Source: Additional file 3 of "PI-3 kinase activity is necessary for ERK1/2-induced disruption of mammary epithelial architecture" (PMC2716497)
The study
The authors grow MCF-10A human mammary epithelial cells in three-dimensional culture on reconstituted basement membrane, where they form acini (spheres of cells around a hollow lumen). They switch on ERK1/2 signalling with Raf:ER, a Raf kinase activated by 4-hydroxytamoxifen (4-HT), and use inhibitors to test which pathways affect cell behaviour and acinar architecture.

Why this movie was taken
It is one of three matched movies (control, 4-HT, 4-HT plus inhibitor) used to track cells. This one shows a Raf:ER acinus, grown for 10 days, then treated with 100 nM 4-HT and 50 μM LY294002, a PI-3 kinase inhibitor. Nuclei carry H2B:GFP, shown in white; cell borders and the matrix are not labelled. Single panel, spinning disk confocal, 40× objective. One frame every 30 min for 20 h, starting 20 h after treatment (the figure legend says 24 h). No clock or scale bar is printed. Whether the frames are single slices or projections is not stated.

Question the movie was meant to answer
With Raf:ER switched on and PI-3 kinase inhibited, what do the cells of the acinus do over 20 h: do they move, divide or change arrangement, and how much?

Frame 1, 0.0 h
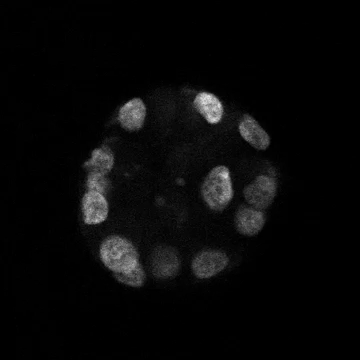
This acinus is a hollow ball of MCF-10A mammary epithelial cells. In such cultures, cells touching basement membrane normally polarise, stop dividing and stay put by day 10, while inner cells die and clear the lumen. Here 4-HT has had about 20 h to activate Raf:ER, which drives MEK and ERK1/2, a pathway that can restart proliferation and loosen epithelial cells into movement. LY294002 blocks PI-3 kinase, which makes the PIP3 that supports Rac-driven protrusion and Akt survival signalling. The movie therefore asks what ERK-activated cells can still do without that input.

So far the acinus keeps its basic architecture: about a dozen H2B:GFP nuclei lie in a single, uneven ring around a largely nucleus-free centre. One large nucleus lies inward of two neighbours on the ring; its cell may have entered the lumen, or may belong to the wall where it curves through the optical section. The chromatin is finely textured with darker patches, probably nucleoli, and no condensed mitotic figure is evident, so the cells in view look to be in interphase. Faint small specks in the lumen are probably remnants of dead cells. Whether any cell is moving cannot be judged from one frame.

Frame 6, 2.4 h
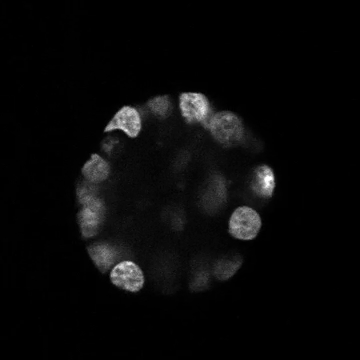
The acinus keeps its single-layered wall and hollow lumen, but the section through it changes, so several nuclei in view are no longer those seen at the start. The inward-lying nucleus and one on the upper right blur and fade nearly in place, while other nuclei sharpen beside or behind them at the top, the right and the lower left. The exchanges are gradual and occur all around the ring, and a matched control acinus shows the same kind of exchange in its opening hours. Settling, slow turning or focus drift is therefore likelier than independent migration driven by ERK, though movement in depth cannot be excluded.

Within the plane, almost every part of the wall drifts the same way, by about a quarter of a nuclear width or less, and the cells that can be followed keep their order. That is shared displacement rather than neighbour exchange.

One wall nucleus shows a pointed end and a concave side facing a dim neighbour. Its cell may be squeezed by an adjacent cell or vacuole, although the tail was faintly present at the start and may partly have come into focus. The bright rim nucleus on the right appears as the nucleus inward of it fades, so its uneven brightening is probably a nucleus entering the section. No mitotic figure or separating daughters appear.

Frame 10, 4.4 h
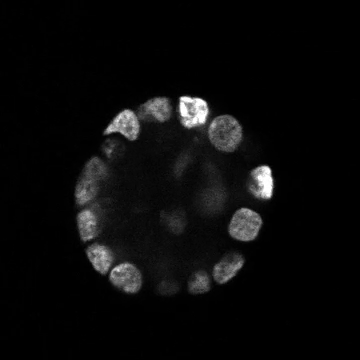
The acinar wall stays intact and the cells that can be followed keep their order, so ERK activation still produces no clear rearrangement, although nuclei are still coming into view. Wall nuclei on several sides, especially along the lower wall and lower left flank, sharpen together while the blurred nucleus inward of the right wall fades further. That common change favours a shift of the whole acinus relative to the focal plane over many cells migrating independently, and it weakens simple rotation as the sole cause. In-plane movements are at most about a fifth of a nuclear width. Because the nuclei in view have partly changed since the start, it cannot be said that every cell kept its original neighbours.

The pointed nucleus keeps its concave side against the same dim neighbour, so the indentation looks like a stable deformation, probably by that cell or a vacuole, rather than a brief squeeze during migration.

Two nuclei, at the top and right of the wall, become steadily brighter and coarser. Early chromatin condensation is possible, but they keep their size and do not round up or form a metaphase plate over 2 h, so a change in optical depth through strongly H2B:GFP-expressing nuclei is likelier; their brightest parts saturate, which exaggerates the coarse look. No cell divides.

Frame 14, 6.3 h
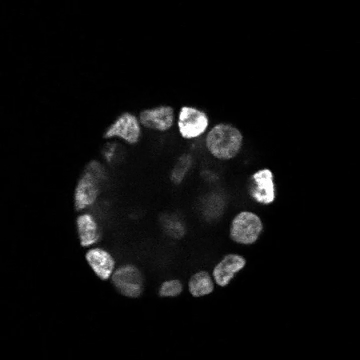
The acinus keeps a continuous single-layered wall and an open lumen, and its cells keep their order, so ERK-activated cells still show no neighbour exchange or division. Between 4.9 and 5.9 h the upper wall moves inward as a group by about a third of a nuclear width, while the lower wall moves much less and the width is unchanged. The first half of this step begins as a small shift of the whole acinus in the same direction, so a mechanical settling is likely to contribute. The cells may be contracting together in the upper wall, but a section through a narrower, tilted part of the ball would look the same.

The second reading gains support inside the ring, where faint bodies sharpen into nucleus-sized, elongated shapes. They are probably wall cells of the acinar cap lying out of focus, though living luminal cells remain possible. On the lower wall, one nucleus fades as its neighbour sharpens, suggesting slight turning or local depth shifts.

The pointed nucleus becomes somewhat less concave, so its deformation is not fixed. The two brightest nuclei have now stayed bright for hours without forming a metaphase plate, which further weakens the mitotic reading.

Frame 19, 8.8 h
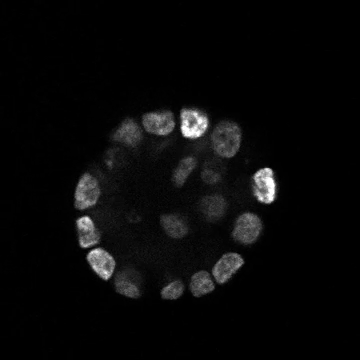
The acinus stays quiescent in architecture: the traceable wall cells keep their order around an open lumen, with no cell seen dividing or passing a neighbour nearly 9 h into the recording, after about 29 h of 4-HT and LY294002. Most wall nuclei move only a small fraction of a nuclear length.

The larger changes look like depth shifts. The nuclei inside the ring sharpen almost in place, while the once-pointed nucleus on the upper left gradually fades and loses its tail and concave edge. Because it blurs as it rounds, its softened shape need not mean that the cell relaxed. The adjacent upper wall edges slightly further inward while the flanks hold their width, which fits a slow tilt or settling better than contraction of the whole acinus. Luminal cells remain possible.

The round nucleus on the upper right narrows to an oval, through either deformation or a different section. All nuclei dim together by nearly a fifth between 6.3 and 6.8 h, an imaging change rather than loss of H2B:GFP. With less saturation, the two brightest nuclei show coarse chromatin around dark, nucleolus-like areas, so interphase remains the better reading.

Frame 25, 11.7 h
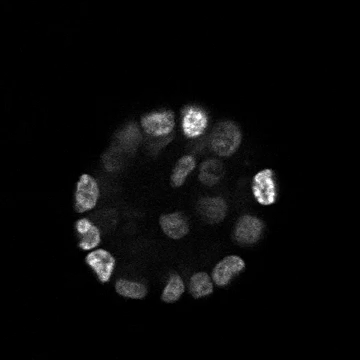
The acinus still holds its cells in place: the wall nuclei keep their order around an open lumen, and none divides. What changes is nuclear shape, so the cells are not mechanically inert. On the lower left flank, one nucleus gradually develops a notch and becomes two unequal, touching lobes. Its chromatin never forms a metaphase plate, so cell division is unlikely. Nuclear folding or a second nucleus entering the section fits better, and early fragmentation cannot be excluded. The nucleus just below tapers, while one on the lower right becomes bean-shaped again, its concave side facing outward as it had briefly around 5–7 h, so its bending comes and goes. Local cytoskeletal forces or vacuoles probably bend them, though a changing section could contribute.

Depth shifts continue: upper left wall nuclei blur while the lower left one sharpens and some inner nuclei become clearer, consistent with slow tilting. The brightest upper nucleus rounds, but its coarse chromatin still looks interphase. The ERK-activated cells therefore deform without detectable migration past one another.

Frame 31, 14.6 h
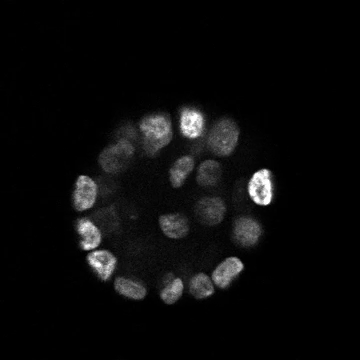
The acinus still behaves as a stable, non-migrating epithelium: its wall cells keep their order around the lumen, no cell divides, and most nuclei shift by only a small fraction of their width, partly as a shared sideways drift.

The two-lobed nucleus on the lower left flank resolves into a single body within about 1 to 1.5 h, keeping a notch on its outward side. Because the lobes neither separate nor condense, division and apoptotic fragmentation now look unlikely; a reversible fold, or a changing section through a lobed nucleus, fits better. The bean-shaped nucleus on the lower right also partly straightens. The two-lobed and bean shapes therefore appear transient, perhaps from fluctuating cytoskeletal forces, whereas the notch is still there.

On the upper left, one blurred nucleus sharpens while its neighbour fades, and a dim nucleus strengthens beneath the adjacent wall nucleus. Another dim body appears inward of a lower wall nucleus. These gradual overlaps probably reflect tilting or small depth shifts, although local cell movement through the section cannot be excluded.

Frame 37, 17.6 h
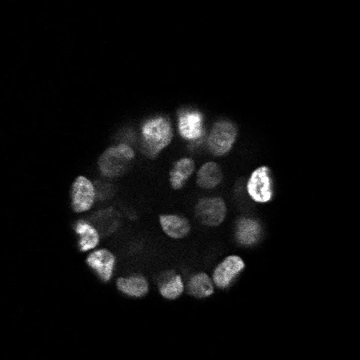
The acinus remains a settled epithelium: no wall cell divides or passes a neighbour, and the upper inner nuclei shift slightly with the wall above them. This coherence suggests the inner cells are held within the same tissue, probably as out-of-focus cells of the acinar cap, rather than wandering freely in the lumen. Upper and lower wall nuclei edge slightly inward while the left flank edges outward, a subtle change that could be settling, tilting or a mild change of acinar shape.

Nuclear remodelling continues locally. One inner nucleus gradually sharpens to a point, and a lower wall nucleus ends with a slanted, slightly concave edge against a dim body that is now larger, probably a neighbouring nucleus at another depth. Crowding or cytoskeletal tension could produce these shapes, though overlap and sectioning could too. The notch on the lower left flank persists for these 3 h. The brightest nuclei keep an interphase texture.

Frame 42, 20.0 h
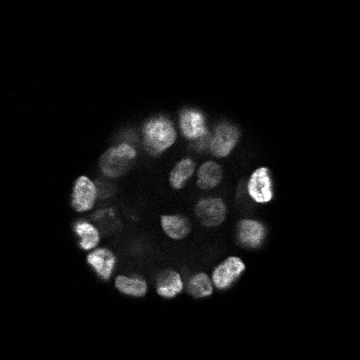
The acinus ends the recording as a settled epithelium: after the first hours its wall cells keep their order around the lumen, and none in view divides, dies or passes a neighbour over the 20 h. In this last interval most nuclei move only a small fraction of their width. The brightest upper nucleus dims while a faint body beside it strengthens, and the lower right wall nucleus sharpens, again fitting small depth shifts.

Local remodelling continues on the lower wall, where a nucleus changes from a slanted edge to a stepped crescent around the dim body. Two nuclei probably overlap or press together there. The outward notch on the lower left flank also persists.

The cells therefore stay intact and deformable with LY294002 present, but show little net movement. In the matched movies an acinus given 4-HT alone rearranges continually, its nuclei shifting about a fifth of a nuclear diameter per half hour, whereas the control and this acinus shift only a few hundredths. LY294002 thus appears to block ERK-driven motility, with one acinus per condition. Lost Rac-driven protrusion could explain this, but no frame reports PI-3 kinase or Rac activity, and 50 μM LY294002 also inhibits mTOR.

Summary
MCF-10A cells build this acinus as an epithelial wall around a lumen. 4-HT activates Raf:ER and so ERK1/2, a pathway that can restart division and movement, while LY294002 blocks the PI-3 kinase products that support Rac-driven protrusion and Akt signalling. Recording began about 20 h into treatment (24 h by the legend).

At 0 h about a dozen nuclei ring the lumen. Up to 4.4 h several fade as others sharpen, so the set in view partly changes. A control acinus shows the same early exchange, so settling, tilt or focus drift is likelier than an ERK response. From 4.4 to 8.8 h the upper wall moves inward by a third to a half of a nucleus, much of it between 4.9 and 5.9 h, while the flanks hold their width and nuclei inside the ring sharpen. From 8.8 to 20 h the traceable cells hold their places, most nuclei moving only a fraction of their width. Some nuclei change shape: one on the lower left flank becomes notched around 9–12 h and stays so. I see no mitotic figure, daughter pair or fragmenting nucleus.

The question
The cells mostly stay put. After about 5 h, nuclei move about a tenth of a nuclear diameter in 5 h, with small shared drifts and local deformation but no visible division or neighbour exchange. The control is similarly still. In the acinus given 4-HT alone, nuclei shift about a fifth of a diameter every half hour, pass in and out of the section and change arrangement throughout, so few can be followed for 10 h.

The three movies together therefore support the view that ERK-activated cells move and that LY294002 prevents most of that movement. The limits are one acinus per condition, sparse sampling of depth, uncertain identities before 4.4 h, and a drug that at 50 μM also inhibits mTOR and other kinases. No frame reports PI-3 kinase or Rac activity, so the link through lost protrusion is a guess.

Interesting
1. Four inner nuclei are in view by 8.8 h and mostly sharpen by 20 h, while the ring keeps nearly its full width. A plane moving toward a round cap should shrink the ring, so living luminal cells or a flattened cap deserve more weight; a projection is also possible. Confidence is moderate that this needs explaining, low on cause. Test: z-stacks with membrane, laminin and cleaved caspase-3 labels.

2. The lower-left nucleus keeps an outward notch for about 10 h, the lower-right one bends, straightens and bends again, and a lower-wall nucleus becomes crescent-like. Actomyosin force, a vacuole or a crowding neighbour could bend them. Confidence is moderate for the notch, low for the crescent, where overlap is likely. Test: lamin and F-actin imaging with myosin inhibition.

3. The right wall nucleus stays very bright and coarse, with dark patches, from 4.4 to 20 h, although saturation exaggerates its texture. Reporter level is likeliest; altered chromatin, even Raf-induced senescence, is speculative. Test: DNA dye, H3K9me3 and p21 staining.

